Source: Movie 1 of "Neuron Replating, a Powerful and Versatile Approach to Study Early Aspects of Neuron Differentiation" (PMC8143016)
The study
The authors isolate hippocampal neurons from E18.5 mouse embryos, introduce genes by electroporation before seeding, and in some cultures detach and replate the neurons after 2 days in vitro. They compare replated with non-replated neurons in differentiation stage, shape and growth cone behaviour.

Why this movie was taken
It is the non-replated example, at 1 day in vitro, for measuring actin turnover by photobleaching (FRAP). A single growth cone (the actin-rich tip of a neurite) of a living neuron expressing GFP-actin is shown in greyscale; brightness reports GFP-labelled actin. The neuron grows on poly-L-lysine-coated glass and was imaged on a Leica SP5 II confocal at 35 °C. Five images were planned before the bleach. Which area was bleached is not stated. The printed clock runs from -10 to 273 s over 64 frames, about 4.5 s apart on average; zero is presumably the bleach. The caption says 3 min, the methods 5 min. Scale bar 2 µm.

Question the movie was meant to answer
How does the GFP-actin signal in the growth cone behave over time after bleaching?

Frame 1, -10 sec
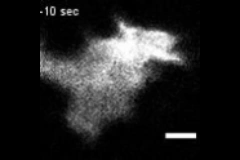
The growth cone is the motile tip of a hippocampal neurite, here at one day in culture, when such neurons are typically still sorting out which neurite will become the axon. It works as an actin machine. In growth cones generally, monomers join filament barbed ends at the leading membrane, myosin and membrane tension drive the network rearward, and cofilin-type factors dismantle it, returning subunits to the front. Filaments form branched meshes in lamellipodia and parallel bundles in filopodia, while microtubules mostly occupy the centre. Bleaching GFP-actin makes this turnover visible: the signal can return only as unbleached actin diffuses in, is incorporated into filaments or is carried in with moving network.

Before the bleach, this growth cone is strongly polarised. GFP-actin is concentrated in one lobe of the distal side, away from the neurite shaft, with a tapering spike at its front and a shorter one on its flank, probably filopodial bundles. The rest of the cone and the shaft carry a dimmer, grainy signal, probably a mix of monomer and sparser filaments, and a second lobe spreads to the side with little enrichment. The bright lobe is probably dense F-actin, though a thicker or ruffled cone would look similar, and near-saturation hides its internal structure.

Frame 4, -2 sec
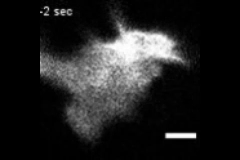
The growth cone keeps remodelling its edge before the bleach. Beside the bright lobe, a thin veil in the notch beneath the front spike fills with GFP-actin, roughly doubling its signal to about the level of the cone body, mostly between -10 and -6 s. Its outermost faint margin moves only about 0.1 to 0.3 µm, so the veil thickens or packs in filaments more than it advances. This is probably assembly in a lamellipodium that had already been pushed out, with cytoplasm following. A sheet spreading down into focus could look similar.

The flank spike also lengthens by about half a micrometre into a faint, splayed projection, consistent with a filopodium extending or swinging into the focal plane. Meanwhile the lobe's outer margin draws back slightly, so growth is local rather than an advance of the whole cone.

The lobe stays strongly enriched in GFP-actin and the second lobe stays dim, so the polarity holds. With the edge changing this fast, later signal changes could reflect shape change as well as subunit exchange.

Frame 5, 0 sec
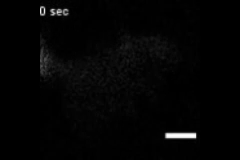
The bleach has destroyed most of the GFP fluorescence across the whole visible growth cone, so both its filaments and its free monomers are now largely dark. This is probably lost label, not lost actin: the network should still be there. A faint ghost of the cone remains at about 5 to 7% of the earlier signal in the front lobe, body and second lobe alike, so the bleach was nearly even; the densest lobe did not keep a larger share. This residue is probably molecules that escaped bleaching, plus any that have already diffused in.

The only substantial signal left is in the visible end of the neurite shaft, itself at less than half its earlier brightness and fading over about 1 µm toward the cone. That gradient could mark the edge of the bleached area, monomer already diffusing in, or both; one frame cannot separate them.

With no bright reserve visible inside the cone, recovery will depend largely on actin from the shaft. It would therefore combine supply along the neurite with local filament turnover, the two being separable mainly by where and when signal returns.

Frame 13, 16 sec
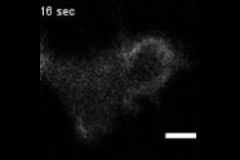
Unbleached actin is refilling the growth cone in two overlapping phases: entry, then assembly. By 6 to 8 s a diffuse, grainy signal already spans the cone, having doubled in the body and tripled in the distant second lobe. The visible end of the shaft slowly brightens rather than draining, so labelled monomer is probably arriving from farther back along the neurite as fast as it passes on. Spreading over several micrometres in seconds suits diffusion far better than actin flow, although GFP returning from a reversible dark state would also rise everywhere at once.

From about 10 s, GFP-actin concentrates clearly at the edges above this background. A streak along the front lobe's margin develops by 16 s into a rim around much of the lobe, leaving a darker core roughly 2 µm across. Labelled subunits are probably joining barbed ends near the membrane. The core was already dim at 4 to 6 s, during diffuse entry, which suggests that it is thinner or less accessible to monomer as well as holding older, bleached filaments. Inward flow of the new network cannot yet be resolved.

The second lobe, previously little enriched, gains a spot near its tip that becomes a roughly 1 µm streak, perhaps a new bundle or ruffle, so assembly is not confined to the front lobe.

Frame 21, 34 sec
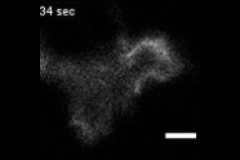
The front lobe now keeps assembling actin while one side of it withdraws. GFP-actin continues to build up in its rim, most strongly along the flank and distal margin, where the band thickens and brightens. This fits continued addition of labelled subunits near the membrane, with the older part of the new network probably being carried inward. The cone body gains about half as much signal as the rim, so label keeps entering throughout while filament incorporation adds to it at the edge.

Along the notch facing the second lobe, the margin retreats about 1 µm, mostly after 18 s, and the veil seen there before the bleach is lost. The rim there sharpens into a curved ridge, perhaps an arc or ruffle compacted by retrograde pull without enough assembly to balance it. The dark core narrows to a slot partly because this edge moves in, so its shrinkage is not pure turnover.

The flank spike regains faint label, and the second lobe's streak becomes a kinked band with dimmer signal beyond it, suggesting modest protrusion there.

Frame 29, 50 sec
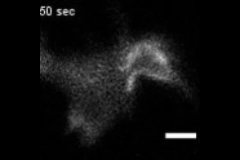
The front lobe is replacing its bleached network from the edges inward while its tip changes direction. The GFP-actin band along its outer side extends back along the flank toward the neck, and the dark core shrinks and turns grey. Labelled filaments carried inward, or subunits exchanging into the core itself, could both do this. The band also shifts inward by 0.2 to 0.4 µm, leaving its distal limb slightly inside a dimmer fringe, which suits retrograde flow, but a thin, sloping edge could look the same.

The notch margin pulls back another half micrometre toward the neck, its ridge brightening, so withdrawal continues more slowly here. The front spike swings toward the notch side and lengthens by 50 s into a faint, thin projection, probably a filopodium whose base shifts as the lobe's distal corner draws in.

The second lobe narrows on its notch-facing side, and its kinked band shortens into a patch, then spreads, so its modest protrusion was not sustained. The cone body brightens steadily, by about a quarter, while the flank rim gains less and the ridge and distal limb gain most. Label therefore still enters throughout, and the strongest increases lie where actin assembles or is compacted.

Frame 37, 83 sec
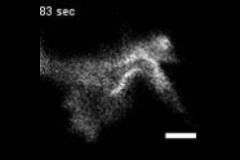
The front lobe starts a new round of protrusion outside its first recovered rim. From about 58 s the faint fringe at its outer corner fills with GFP-actin into a rounded sheet, with a bright patch at its tip by 78 s, probably dense new assembly or a ruffle. The older band now lies well behind this edge and has moved inward by 0.6 to 0.7 µm, strengthening the case for retrograde flow over a merely sloping edge. At 1.0 to 1.3 µm/min, that flow would be slow beside the 4 to 5 µm/min measured in other cultured neurons (PMC5575062), unless band position understates filament movement.

The lobe is also splitting: its margin withdraws between the new sheet and the front spike, leaving a cleft, while the spike swings further toward the notch and its base broadens into a limb. The notch ridge sharpens and its neck end shifts inward about 1 µm, leaving dimmer material outside, as expected of a contracting arc.

The cone body also gains signal, but at 63 s dim parts of the cone and shaft fade at once while bright bands strengthen, probably a change of contrast or focus, so levels before and after cannot be compared directly. The second lobe spreads slightly toward the shaft without strong enrichment.

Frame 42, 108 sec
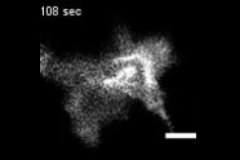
The growth cone switches from withdrawal to protrusion along the notch, so the edge lost earlier is being rebuilt. From about 93 s a grainy GFP-actin sheet fills the notch between the ridge and the front spike, and by 108 s its margin has advanced roughly 1.5 µm. Renewed branched assembly against the membrane probably drives this, although a sheet settling into focus could contribute.

The ridge does not follow the new edge. It stays behind it, thickening and brightening while its neck end shifts further inward by more than half a micrometre. The front band's distal limb also moves inward about half a micrometre. This fits older network flowing rearward and being compacted as new actin forms outside it, though local assembly could also brighten the ridge.

The outer sheet spreads as its bright tip patch fades, and the cleft becomes shallower, so the splitting stalls. The flank spike broadens into a faint projection, and the front spike swings further toward the second lobe.

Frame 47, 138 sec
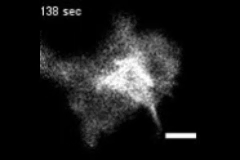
The front lobe spreads a new lamellipodium around its outside while its older actin gathers into one dense central mass. The outer sheet fills the cleft by about 123 s, then advances more than 1 µm along the distal side, ending as a dim, rounded fan. Fresh assembly at its edge probably drives this.

Behind it, the front band moves inward by a few tenths of a micrometre and the notch ridge merges with it, while the core between them brightens. Networks flowing inward from opposing edges, perhaps compacted by myosin, could produce this mass; subunit exchange or local thickening could add to it. Recovery here therefore no longer reads as turnover alone.

The front spike's broad base is absorbed into the lobe, leaving a thin filopodium that swings further toward the second lobe. The flank projection also widens and extends. The second lobe retreats on its shaft-facing side while a faint sheet spreads into the notch, so protrusion remains locally controlled.

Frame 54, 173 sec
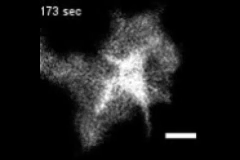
The growth cone gathers its recovered actin into a compact hub with bundle-like arms, while thin lamellipodium spreads around it. The mass's grey core fills by about 148 s, and its distal margin then moves inward by roughly half a micrometre. Its notch side hollows out, leaving dimmer sheet behind.

The neck-end arm swings toward the second lobe, its tip shifting about 1.5 µm, and narrows into a straight band by 173 s. Another arm sharpens toward the neck. Myosin pulling loose meshwork into aligned bundles is a likely cause, but new assembly or membrane folding could produce similar bands. GFP-actin recovery here therefore mixes exchange with redistribution.

On the flank, the lamellipodium fills the gap beside the old projection by 158 s and advances about 1 µm, whereas the distal edge holds nearly steady. The second lobe's tip broadens and brightens modestly, perhaps through renewed assembly. The front filopodium keeps swinging toward it, its base moving with the contracting hub.

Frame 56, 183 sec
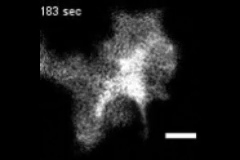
The hub keeps rearranging its actin, but one of its bundle-like arms proves short-lived. The arm pointing toward the neck thins by 178 s and is gone by 183 s, either disassembled, drawn into the hub or tipped out of focus. A slightly dimmer waist now crosses the hub, so its compaction is uneven.

On the notch side, the hub and the arm toward the second lobe join into a smooth, inward-curving arc that ends at the front filopodium. Such a shape suits a contractile actin cable under tension, probably myosin-driven, though tension is not measured here. The lamellipodium below it withdraws beside the filopodium, opening a gap, while its middle advances by a few tenths of a micrometre. The filopodium's base shifts about 0.3 µm with the hub.

Elsewhere, the sheet between neck and flank fills outward slightly, and the dim pocket behind the distal edge brightens. The second lobe's tip becomes blunter, so assembly continues outside the contracting centre.

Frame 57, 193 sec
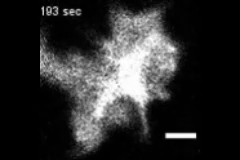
The growth cone holds its architecture over these 10 s, and the sudden brightening is probably not a burst of actin recovery. GFP-actin signal rises almost everywhere at once, in the hub, the thin lamellipodium, the second lobe and the neurite shaft that supplies label. Diffusion or filament assembly should not brighten source and destination together so abruptly, so a change in acquisition or focus is more likely, and this step should not be read as part of the recovery curve.

The hub now saturates, so the loss of its dim waist cannot be taken as compaction. Its curved arc, the arm toward the second lobe and the front filopodium stay nearly in place, suggesting that the contracting centre has slowed or its forces are briefly balanced. Faint fringes beyond the second lobe's tip and on the neck-side flank, and dim signal in the gap beside the filopodium, could be new protrusion, but may be thin membrane that was previously too dim to see.

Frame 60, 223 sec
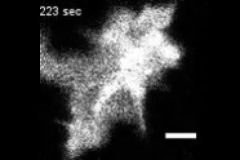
The growth cone shifts its actin enrichment from the compact hub toward the outer part of the front lobe. By 203 s GFP-actin strengthens in a hooked band around the dim distal pocket. The band then condenses into an arm with a bright tip as the pocket fills, while the distal margin below it withdraws by up to 1 µm. Contraction of this sheet without enough new assembly is likely, but folding or thickening would look similar. The hub becomes broader and grainier, and near-saturation prevents measuring how much actin it loses.

The notch arc resumes moving inward, by about half a micrometre, and sharpens toward a V, so its pause was brief. The filopodium and arm tips follow, as expected of connected structures under tension.

Protrusion continues elsewhere. The flank sheet becomes two rounded lobes, one extending a corner outward. The second lobe fills the fringe at its tip, after a brief bright rim at 203 s, and widens toward the shaft, where a thin, probably filopodial spike appears by 223 s. The shaft does not brighten, so these gains probably reflect local assembly and redistribution.

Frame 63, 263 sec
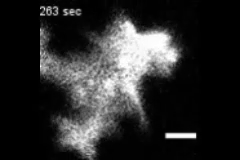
The growth cone loses its outer flank lamellipodium and packs actin along the new edge. The two flank lobes join into one sheet by 233 s, but by the next image, at 253 s, it has collapsed inward, withdrawing about 1.5 µm by 263 s. At roughly 3 µm/min this outpaces the earlier inward movement of actin bands, but not the 4 to 5 µm/min retrograde flow measured in other cultured neurons (PMC5575062). Flow continuing while assembly at the edge stops could therefore suffice; loss of adhesion with actomyosin contraction, or a sheet folding back as a ruffle, are alternatives. GFP-actin concentrates in a broad block where the sheet retreats, suggesting compaction or stacking, though saturation prevents measuring it.

Meanwhile, the arm toward the second lobe shortens and fades to a patch, probably through disassembly or dispersal, while the front filopodium persists. The second lobe now reaches the edge of the view; where it leaves, it shifts more than 1 µm toward the notch side, so its true tip cannot be followed. Its shaft-side spike gives way to a broader sheet, and the margin above indents. The shaft does not brighten and total signal falls, so late brightening mainly reports reshaping, not new supply.

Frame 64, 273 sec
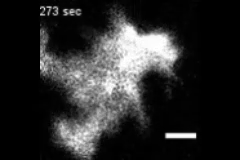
The growth cone is still remodelling when the movie ends, so its actin never settles into a steady shape. The distal sheet between the front filopodium and the dense block withdraws by a few tenths of a micrometre, leaving a smooth concave edge, consistent with continued contraction. A faint, broken strand now extends about 1.5 µm from its outer corner, either a new filopodium or a retraction fibre. The front filopodium becomes dimmer and more diffuse, perhaps losing filaments or tilting out of focus, while the flank projection lengthens by about half a micrometre even as its bright base shifts inward.

The shaft stays dim and the block stays saturated, so a final recovery level cannot be read here. Across the movie, GFP-actin returns in stages: diffuse entry within seconds, edge-enriched assembly from about 10 s, then increasing redistribution as protrusion and contraction reshape the cone. A single recovery curve would mix these processes.

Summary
A growth cone adds actin subunits at its membrane while myosin and membrane tension typically draw the network inward, where it is disassembled or reused. Before the bleach, this cone held GFP-actin mainly in its front lobe. The bleach at 0 s removed about 95% of the label almost evenly, leaving the shaft as the main visible reserve. Diffuse signal spanned the cone by 6-8 s, probably as labelled monomer diffused in. From about 10 s the front lobe rebuilt an actin rim, clear by 16 s and strong at 34 s.

Edges then advanced and withdrew locally: the notch margin retreated at 18-50 s and rebuilt at about 88-108 s. Older bands moved inward at about 1 µm/min while new sheet formed outside them, merging into a dense hub by 138-173 s, probably through retrograde flow and contraction. After 203 s the hub loosened and enrichment shifted outward. By 263 s the flank sheet had collapsed into a dense block, and remodelling continued at 273 s.

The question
The movie answers this partly. GFP-actin returns quickly and unevenly: diffuse entry within seconds, edge enrichment from about 10 s (16 and 34 s frames), then inward-moving bands and a central hub (108-173 s). About 39% of the lost signal in view is back by 58 s. This shows that labelled actin re-enters the cone and becomes enriched again within minutes, and suggests assembly near the membrane.

A half-time or mobile fraction cannot be read reliably. The cone changes shape, bright regions saturate before the bleach and again late, and brightness steps abruptly twice, probably from acquisition or focus: contrast steepens at 63 s, and signal rises almost everywhere about 1.6-fold at 193 s. The replated example, on the same clock, shows neither step. Supply from the shaft could also limit recovery, though the shaft never visibly drains in the first minute. The first 58 s report turnover best. One non-replated cone cannot settle the comparison with replated neurons.

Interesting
1. The hub forms by 138-173 s, then loosens after 203 s. This could be one cycle of actomyosin contraction and release. Confidence is moderate for the rearrangement, low for its cause. Test: image GFP-actin with tagged myosin light chain, with and without blebbistatin, at unsaturated exposure.

2. The front filopodium swings toward the second lobe, its tip moving roughly 4 µm by 108 s, and its base later shifts with the hub. The contracting network may drag a weakly attached bundle. Confidence is moderate, because a filopodium could have been replaced between frames. Test: track base and tip with a membrane marker and an adhesion marker, such as paxillin.

3. Dense actin ends in the same lobe as before the bleach, despite the intervening hub. A persistent local cue, such as Rac activity or adhesion, might favour that side; chance is equally possible. Confidence is low. Test: image many unbleached cones for longer with a Rac biosensor, which would also check for photodamage effects.

